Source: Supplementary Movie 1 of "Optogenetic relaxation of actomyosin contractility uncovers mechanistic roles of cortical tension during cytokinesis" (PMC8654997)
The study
The authors build a light-controlled tool, OptoMYPT, from part of MYPT1, a regulatory subunit of myosin light chain phosphatase, and test it in cultured mammalian cells and Xenopus embryos.

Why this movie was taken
It is part of the first characterisation of the tool, in living MDCK (canine kidney) cells. Left panel: SspB-mScarlet-I-MYPT169, the light-controlled part, carrying residues 1–169 of MYPT1, which include PP1c-binding sequence. Right panel: PP1c-miRFP703, the tagged phosphatase catalytic subunit. The panels appear to show the same field. Both are in greyscale, brighter meaning more tagged protein; the coloured text only names the protein. The cells also express Stargazin-mEGFP-iLID, an unshown plasma membrane anchor whose iLID part is designed to bind SspB in blue light. Blue light is given to the whole field; its start is not marked in the frames seen. The 31 frames run from 00:00 to 00:30 on the printed clock (units not stated, probably hours:minutes, so about 1 min apart). Scale bars 20 µm.

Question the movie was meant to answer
Does the distribution of either protein within the cells change with blue light, and how do the two compare?

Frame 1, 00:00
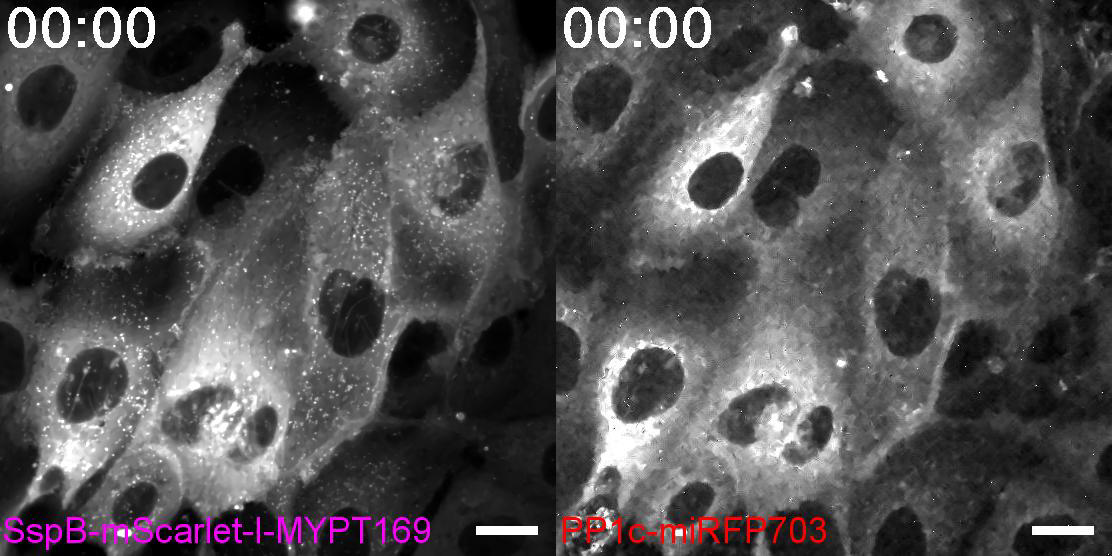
These MDCK cells carry a light-controlled version of the brake on their own contractility. Myosin II pulls on cortical actin when its regulatory light chain is phosphorylated, by kinases such as ROCK and MLCK. Myosin phosphatase reverses this: its catalytic subunit, PP1c, is directed to its substrate by MYPT1. Here MYPT169 keeps PP1c-binding sequence, while SspB replaces native targeting. Blue light should expose iLID's SspB-binding peptide on the Stargazin anchor, drawing MYPT169 to the plasma membrane. The test is whether PP1c goes with it, towards the cortical myosin.

At this point both proteins look mainly cytosolic: they fill the cell bodies, brightest in the thick perinuclear cytoplasm, and leave the nuclei dark. In other cells PP1c can be abundant in nuclei, depending on isoform (PP1β in heart muscle cells, PMC6422231), so MYPT169 may already hold it in the cytoplasm here. That cannot be the only reason, because a binucleate cell with very little MYPT169 also has less PP1c in its nuclei than around them. Expression varies widely between cells. MYPT169 also sits in many small puncta, mostly without a clear PP1c counterpart, perhaps vesicles or lysosomes holding tagged protein. Some borders are already brighter in both panels, which could reflect overlapping cell edges or some binding already present, so recruitment must be judged as a change from this state.

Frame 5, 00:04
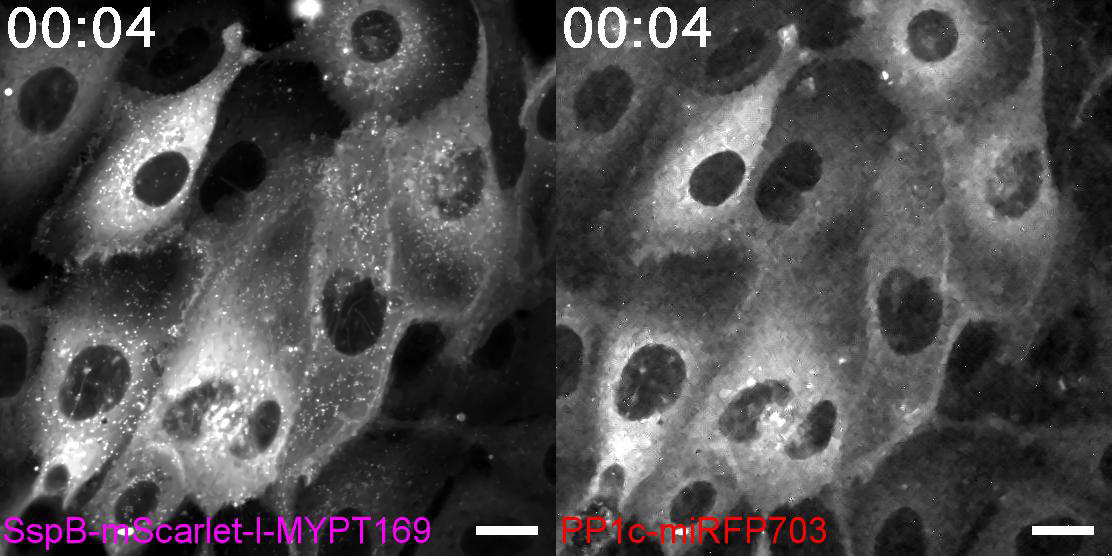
Neither protein has redistributed toward the plasma membrane. MYPT169 still fills the cytoplasm around dark nuclei, and the borders that were already bright have not strengthened against their cell bodies. In other cells, iLID captures SspB with a half-time of about 5 s of blue light (PMC10393062), so the anchor is probably still in its dark state and these minutes serve as a baseline.

PP1c around the nuclei becomes gradually dimmer, by over a tenth in the brightest cytoplasm but only a few per cent in typical areas, and neither the borders nor the nuclei gain signal in return. MYPT169 does not dim, which argues against a focus change. Bleaching of miRFP703 is possible, but it should take a similar fraction everywhere, so the cause stays open.

The MYPT169 puncta change their arrangement from minute to minute, as mobile vesicles would, while PP1c still shows no matching pattern across most of them. The cells mostly keep their contacts but are not static: the dark gap beside one cell lengthens by about 2 µm, so edges already move without recruitment.

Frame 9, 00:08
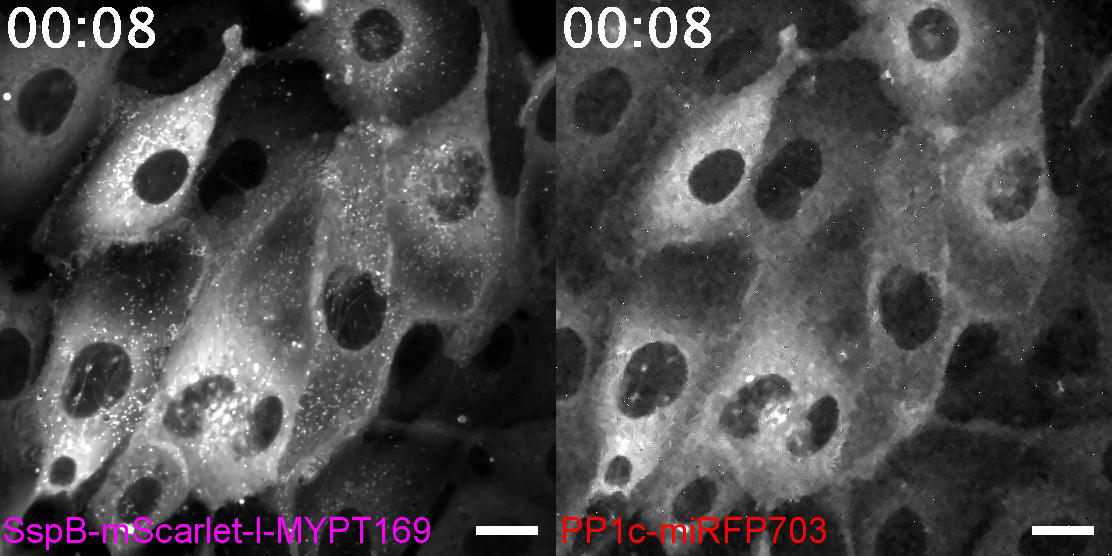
The cells have still not drawn MYPT169 to the plasma membrane. It stays in the cytoplasm around dark nuclei, and its borders change no more than they do from minute to minute. Four further minutes without capture fit an anchor that is still in its dark state, which extends the baseline.

PP1c keeps the same broad pattern and dims again, mostly in its brightest areas. MYPT169 shows no comparable loss and no other compartment gains PP1c, so some loss of miRFP703 signal remains likelier than relocation.

One cell enlarges and rounds up a dark space near its tapered end that excludes both proteins, from about 39 to 57 µm², and carries it towards its nucleus. It may be a fluid-filled vacuole; its growth here cannot be an effect of recruitment.

The small MYPT169 puncta keep rearranging, whereas the larger bodies clustered between the nuclei of one cell stay almost in place. These may be larger, less mobile endosomes or lysosomes.

The ragged margin of the strongly expressing elongated cell draws back a few micrometres towards its nucleus, and the gap beside another cell lengthens by about 3 µm. With no sign of recruitment, this is probably ordinary edge turnover and migration, and similar movements later should not automatically be credited to light.

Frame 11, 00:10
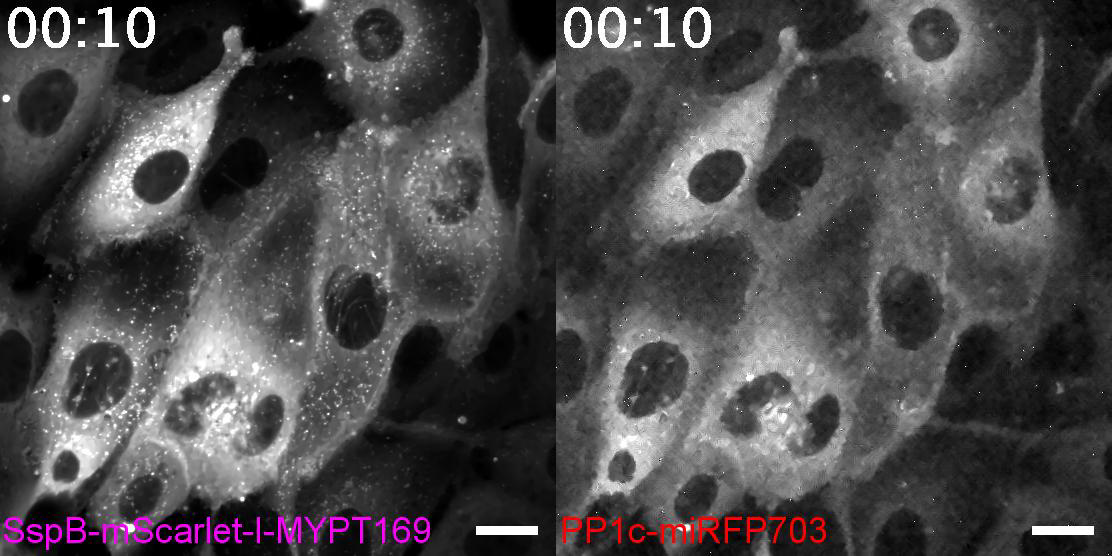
The cells have still not recruited MYPT169 to the plasma membrane. It keeps its cytoplasmic distribution, and neither the free edges nor the cell-cell borders gain signal over the adjacent cytoplasm. PP1c also stays in place, and its earlier dimming has levelled off, which steady bleaching would not do. No blue-light label is printed yet, so two more minutes extend the dark-state baseline.

The small MYPT169 puncta continue to shuffle, probably by vesicle traffic, while the larger bodies between the paired nuclei persist. PP1c is also bright and patchy there, and some spots over the neighbouring cell's nucleus are visible in both panels. The two proteins may therefore share some compartments, through MYPT169-PP1c binding or uptake into lysosomes, but thick or folded cytoplasm could give the same match.

The vacuole-like space keeps its larger size, near 59 µm². The strongly expressing cell's ragged margin changes only in fine detail, but the gap beside another cell lengthens again, by about 9 µm in all since 00:00. Cell movement is therefore part of the baseline, with nothing to mark a change in contractility.

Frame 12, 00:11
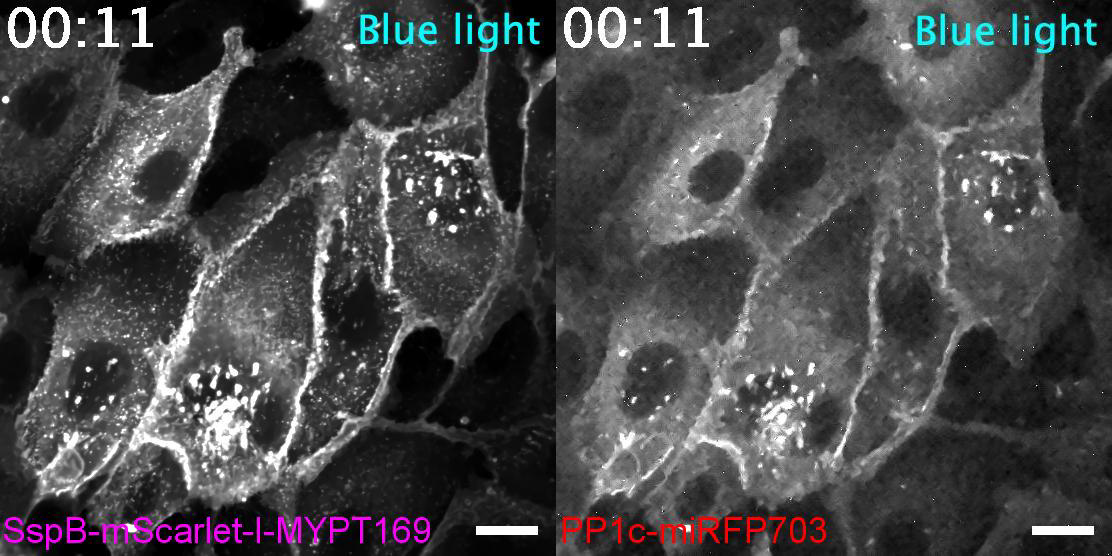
Blue light has now switched the anchor on, and the cells pull MYPT169 out of the cytosol onto their membranes within a single frame interval. Cell-cell borders become sharp, bright lines, rising from about 1.2-1.7 to 3.0-3.7 times the nearby cytoplasm, while the perinuclear cytoplasm dims, so this is redistribution rather than brightening alone. The abrupt change with light supports the earlier minutes having been a dark-state baseline.

PP1c moves to the same borders over the same interval, most likely carried by its binding to MYPT169. Its borders reach only about twice the nearby cytoplasm, perhaps because some PP1c is unbound or held by other partners. In the binucleate cell with very little MYPT169, cytoplasmic PP1c does not fall, which also points to MYPT169 as the carrier.

Both proteins also concentrate on large bodies beside and over several nuclei, where fainter signal lay before, and the vacuole-like space gains a bright rim. These are probably internal membranes carrying Stargazin anchor: the anchor itself marks internal spots as well as borders in other MDCK cells of this study. That weakens simple lysosomal uptake as the explanation for their shared signal.

The cells largely keep their outlines. PP1c has reached the membrane, but lower myosin phosphorylation or tension is not shown here.

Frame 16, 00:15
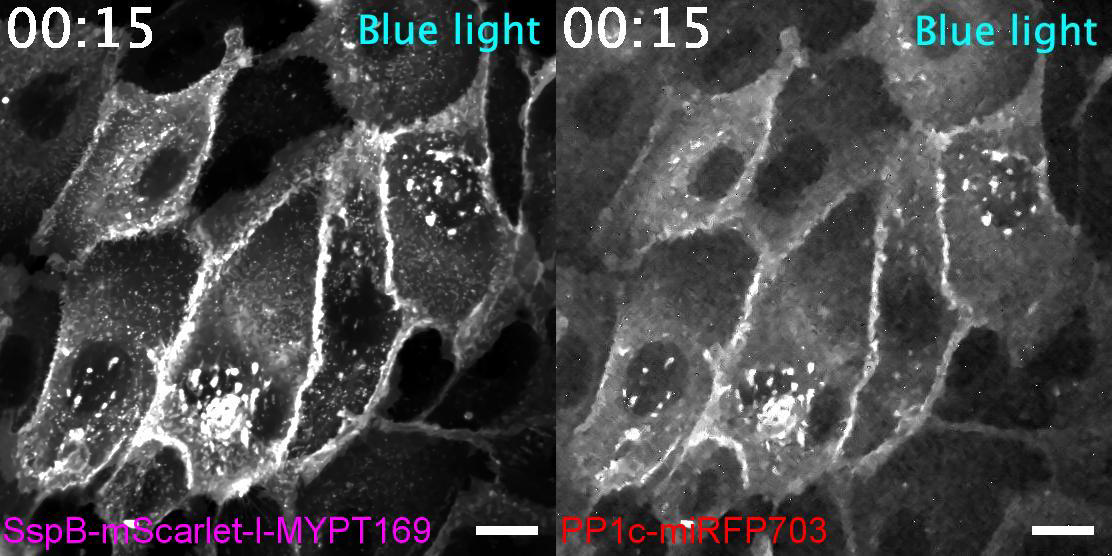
The cells are now holding MYPT169 at the membrane, while PP1c goes on building up there. Most of the MYPT169 shift was complete by the first lit frame, and the left-behind cytoplasm stays dim; its brightest borders are near the display limit, so a further rise could be hidden. In other work, lit iLID releases SspB with a half-time of about 20 s (PMC10393062), so this plateau probably reflects repeated light activation balancing release.

PP1c borders had gained only about half to two thirds of their contrast at 00:11 and approach a plateau by 00:15, against a diffuse pool that persists. Membrane-held MYPT169 may be picking up more PP1c as it exchanges with other partners, or more of the complex may still be arriving.

The large bodies between the paired nuclei become brighter and more crowded in both panels. Internal anchor may still be filling, or membrane carrying the complex may be gathering there.

The neighbouring cell's outer edge becomes smoother and sharper, and at its tapered end it pushes out a thin sheet, about 5 µm in four minutes. Less myosin pulling could favour such a lamella, but one edge without an unlit comparison could be ordinary protrusion. Bright membrane covers part of the vacuole-like ring, so its size is hard to judge.

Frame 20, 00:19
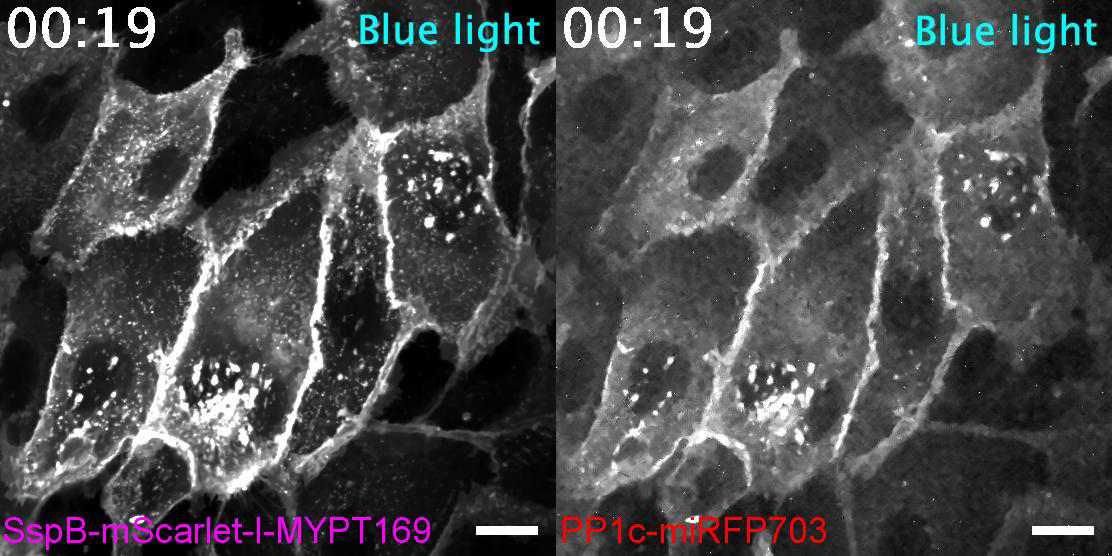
The cells keep both proteins at the plasma membrane under continued light, with no further large wave of recruitment. MYPT169 borders hold their contrast, and PP1c still traces the same contacts over a persistent diffuse pool, gaining only a little, so the phosphatase stays with its carrier for minutes rather than visiting briefly.

Inside the cell with paired nuclei, the tight, rounded cluster of large bodies loosens over successive minutes into an uneven band without clearly spreading over more of the cell, while those over the nuclei shift little. PP1c follows the same rearrangement, which strengthens the case that both proteins ride on the same membranes. Motor-driven movement of endosomes or Golgi elements could reshape the group; so could folding of membrane, and neither need involve myosin.

The neighbouring cell's thin sheet advances another 2-3 µm and then stalls near 00:18. In other MDCK cells of this study, prolonged light with MYPT169 produces protrusions, so relaxation of the edge is plausible, though not shown here. The vacuole-like ring persists. Most contacts hold, but the gap beside another cell keeps lengthening, as it did before light, leaving any drop in tension undemonstrated.

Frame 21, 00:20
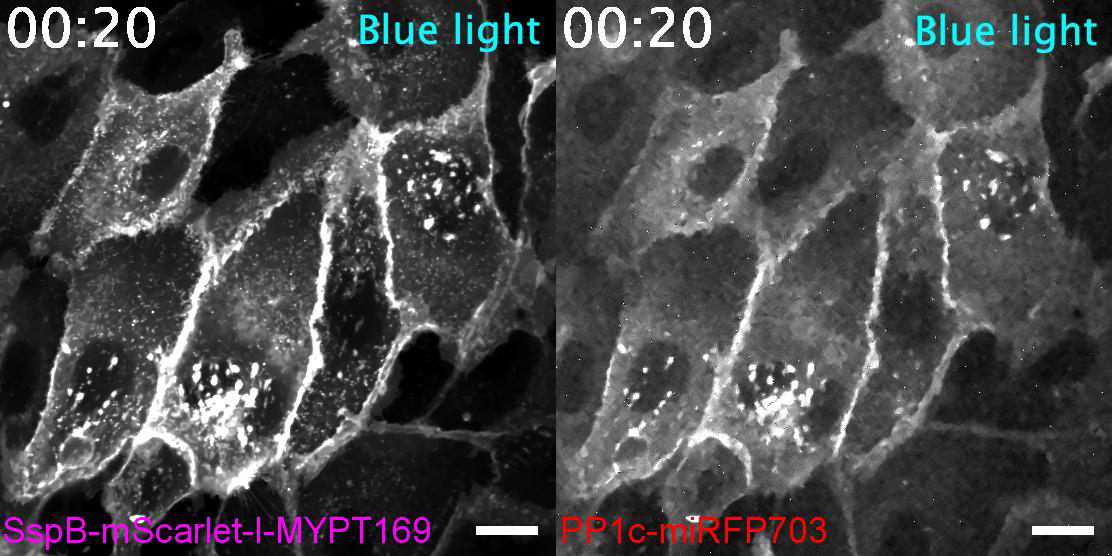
The cells remain at the lit plateau: MYPT169 and PP1c still mark the same cell-cell borders, with no visible release into the cytoplasm or fresh recruitment. Under continued blue light, membrane capture probably balances unbinding, although individual molecules could still be exchanging within this steady pattern.

In the cell with paired nuclei, the large bodies over the nuclei stay almost in place and the crowd between them only rearranges slightly. Small MYPT169 puncta still shuffle, probably through vesicle traffic or membrane ruffling. The neighbouring cell's ring becomes a little rounder, and its thin sheet no longer advances.

The main cell-cell borders keep their lengths and shapes. Nine minutes after recruitment first appeared, sustained PP1c targeting has not visibly reshaped these contacts, but neighbours and adhesions could hold them in place even if myosin were less active. Free edges, such as the one that put out the sheet, are less constrained and may be the better place to look for relaxation.

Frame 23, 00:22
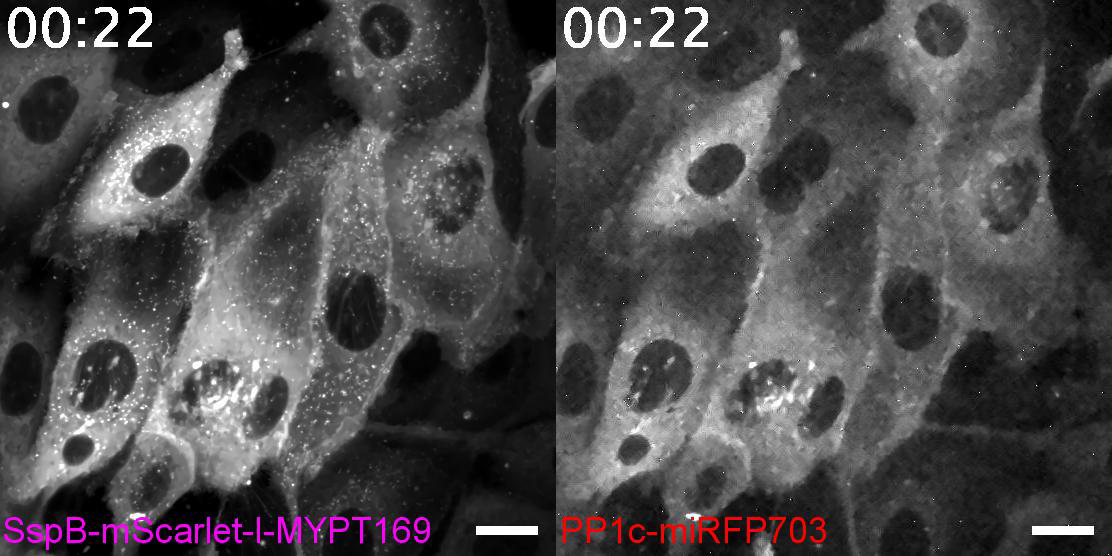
With blue light now off, the cells release MYPT169 from their membranes back into the cytosol. At 00:21 the borders are weaker but still sharp, with roughly half of their light-driven contrast left; by 00:22 about a tenth or less remains, while the perinuclear cytoplasm has refilled around dark nuclei. This loss and gain point to redistribution rather than bleaching. Release is slower than capture, probably because iLID must relax to its dark state and freed SspB can rebind while some anchors remain active.

PP1c leaves the borders on the same schedule and returns to the cytoplasm rather than entering the nuclei. Its reversal alongside MYPT169 strengthens the case for carriage by its binding partner.

The large internal bodies also dim in both panels but keep residual signal, supporting reversible capture by internal anchor. Small MYPT169 puncta persist, so they probably do not depend on light. The ring beside one nucleus becomes a dark space within bright cytoplasm again, about as large as before light (near 63 against 59 µm²), as expected of a vacuole that excludes both proteins and survived the lit period.

The neighbouring cell's thin sheet stays extended, and the other contacts hold, so no contractile recovery is visible yet.

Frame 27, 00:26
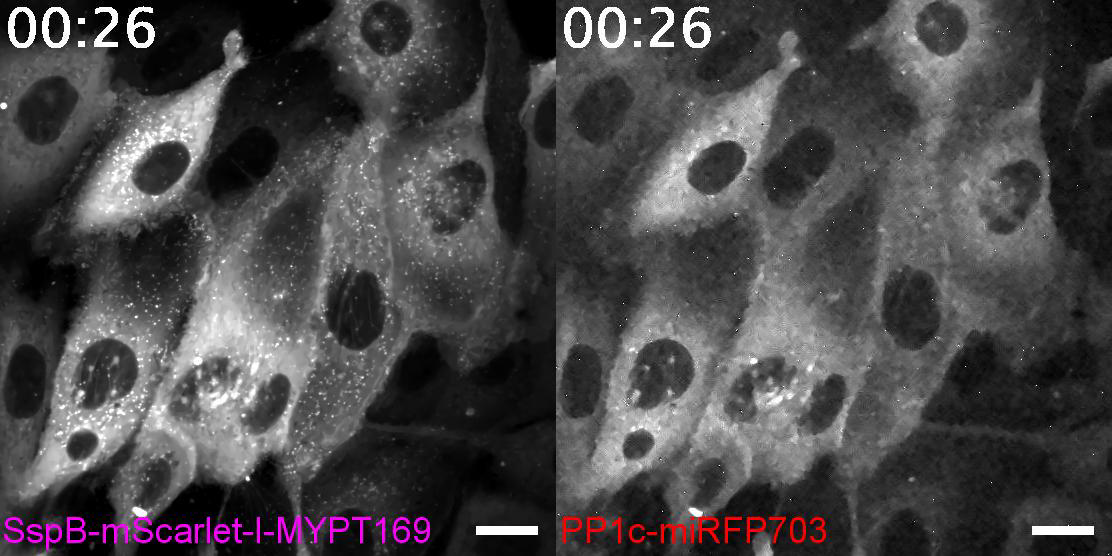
The cells finish returning both proteins to the cytosol, as the last membrane-held MYPT169 comes off. The brightest leftover contact, beside the cell with paired nuclei, weakens over the first two minutes and then changes little, leaving low border signal like that before light. A fast release followed by a short, weak tail fits iLID molecules relaxing independently, with freed SspB occasionally rebinding to those still active.

PP1c fades from that contact too and stays diffuse around dark nuclei, so the phosphatase has not been left behind at the cortex. In both panels the large internal bodies fall to about their strength before light but do not disappear.

The small MYPT169 puncta keep shuffling, and the vacuole-like space still excludes both proteins. Most contacts hold, but the cell with paired nuclei draws its trailing edge in by 2 µm or more, leaving thin retraction fibres, and a small gap widens between it and a neighbour. That edge was already withdrawing in the light, so migration explains it as well as returning contractility would.

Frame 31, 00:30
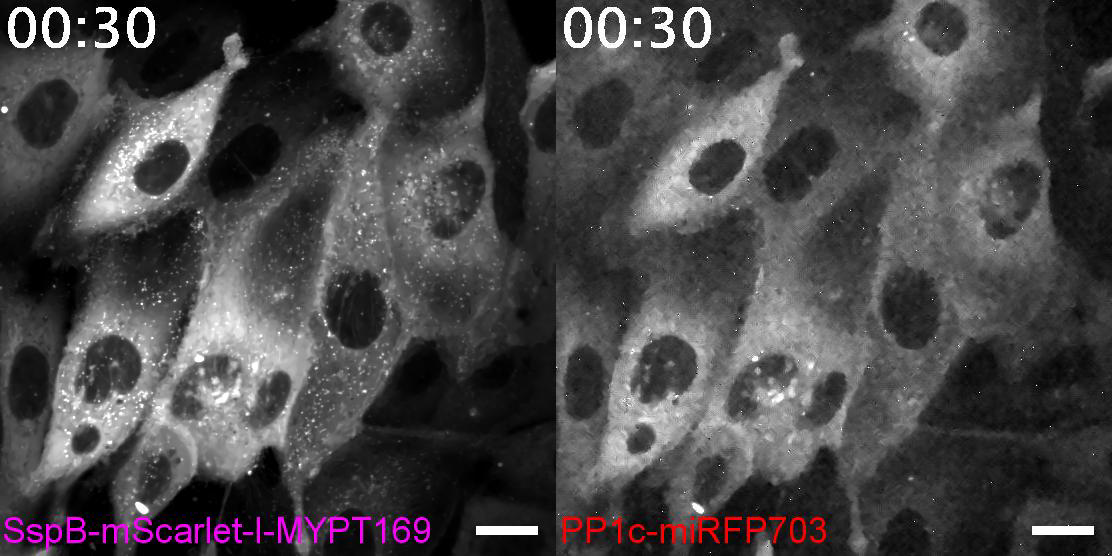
The cells have returned to a steady dark state: MYPT169 and PP1c stay in the cytosol around dark nuclei, and the borders show no renewed recruitment or further clear loss. The few contacts that remain slightly bright resemble those before light, so most iLID has probably relaxed and freed SspB has little left to bind. Because both proteins moved to the membrane and back together, MYPT169 very likely carries PP1c, although only part of the PP1c pool visibly follows it.

Large bodies between the paired nuclei persist in both panels, at about their strength before light, and shift from streaks towards rounder blobs. Continued signal in the dark suggests trapped protein or another attachment besides lit anchor, on membranes that are still remodelling. The vacuole-like space shrinks slightly, from about 63 to 52 µm², perhaps by losing fluid or membrane.

The gap between the cell with paired nuclei and its neighbour opens further, and the thin sheet formed in the light withdraws about 2 µm. Returning myosin activity could do this, but so could ordinary migration, which has run throughout. The movie therefore shows reversible delivery of phosphatase, but not whether myosin was dephosphorylated or tension fell.

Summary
These MDCK cells use light to place a myosin phosphatase subunit at their cortex. In the dark (00:00–00:10), MYPT169 and PP1c are mainly cytosolic and leave the nuclei dark. Blue light should expose iLID's SspB-binding peptide on the Stargazin anchor. By 00:11 the cells have drawn MYPT169 onto cell-cell borders and large internal bodies while the cytoplasm dims, and PP1c has followed, although part of it stays diffuse and its borders keep strengthening to about 00:15. Both hold this pattern through 00:20, probably as repeated activation balances release. About half of the border contrast is left at 00:21 and a tenth or so at 00:22, as the cytoplasm refills; the remainder fades by about 00:26, and the dark pattern holds to 00:30. This fits iLID relaxing, with a half-time near 20 s in other cells (PMC10393062), plus some rebinding. Native myosin phosphatase opposes myosin light chain kinases, so cortical PP1c could lower tension. Most contacts hold, but cells migrate throughout: one gap lengthens before, during and after light. Neither myosin phosphorylation nor tension was measured.

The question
Yes: both proteins change distribution with blue light, and the movie answers this clearly. MYPT169 moves from cytosol to borders between 00:10 and 00:11, holds there at 00:15, and is largely back by 00:22. PP1c shares the same places and starts and reverses in the same frames. On strong contacts PP1c has only half to two thirds of its final contrast at 00:11; whether it lags MYPT169 is unclear, because those MYPT169 borders are near the display limit. PP1c borders end at about 2.3–3 times the nearby cytoplasm, against 3.4–4.3 for MYPT169, but the panels may be scaled differently. PP1c also dims early, mostly in bright areas, and then levels off; the cause is unclear. Carriage by MYPT169 is very likely: in a binucleate cell with little MYPT169, cytoplasmic PP1c does not fall in light. That cell may also differ in other ways, and no tool lacking MYPT169 is shown.

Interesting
First, light loads both proteins onto bodies beside and over nuclei (00:15), and by 00:30 they are back to the weaker signal they had before light. Internal membranes probably carry anchor with iLID facing the cytosol, since the anchor itself marks internal spots in another movie of this study; phosphatase may thus reach substrates away from the cortex. I am fairly confident of the shared recruitment, but not of the bodies' identity. Imaging the anchor with endosome, lysosome and Golgi markers would test it.

Second, one cell holds a rounded space that excludes both proteins. It grows from about 37 to 59 µm² before light, gains a bright rim at 00:11 and is dark again, at similar size, at 00:22. It may be a vacuole whose membrane came from the cell surface; this is moderately likely. Dextran uptake and a membrane dye could test it.

Third, the same cell pushes out a thin sheet by about 7 µm between 00:11 and 00:18, stalls, and withdraws a few micrometres after light. Relaxed cortex could allow this, as protrusions form with MYPT169 under longer light in another movie of this study, but one edge in a moving monolayer is weak evidence. Repeating it with SspB lacking MYPT169, with an actin marker, would test it.

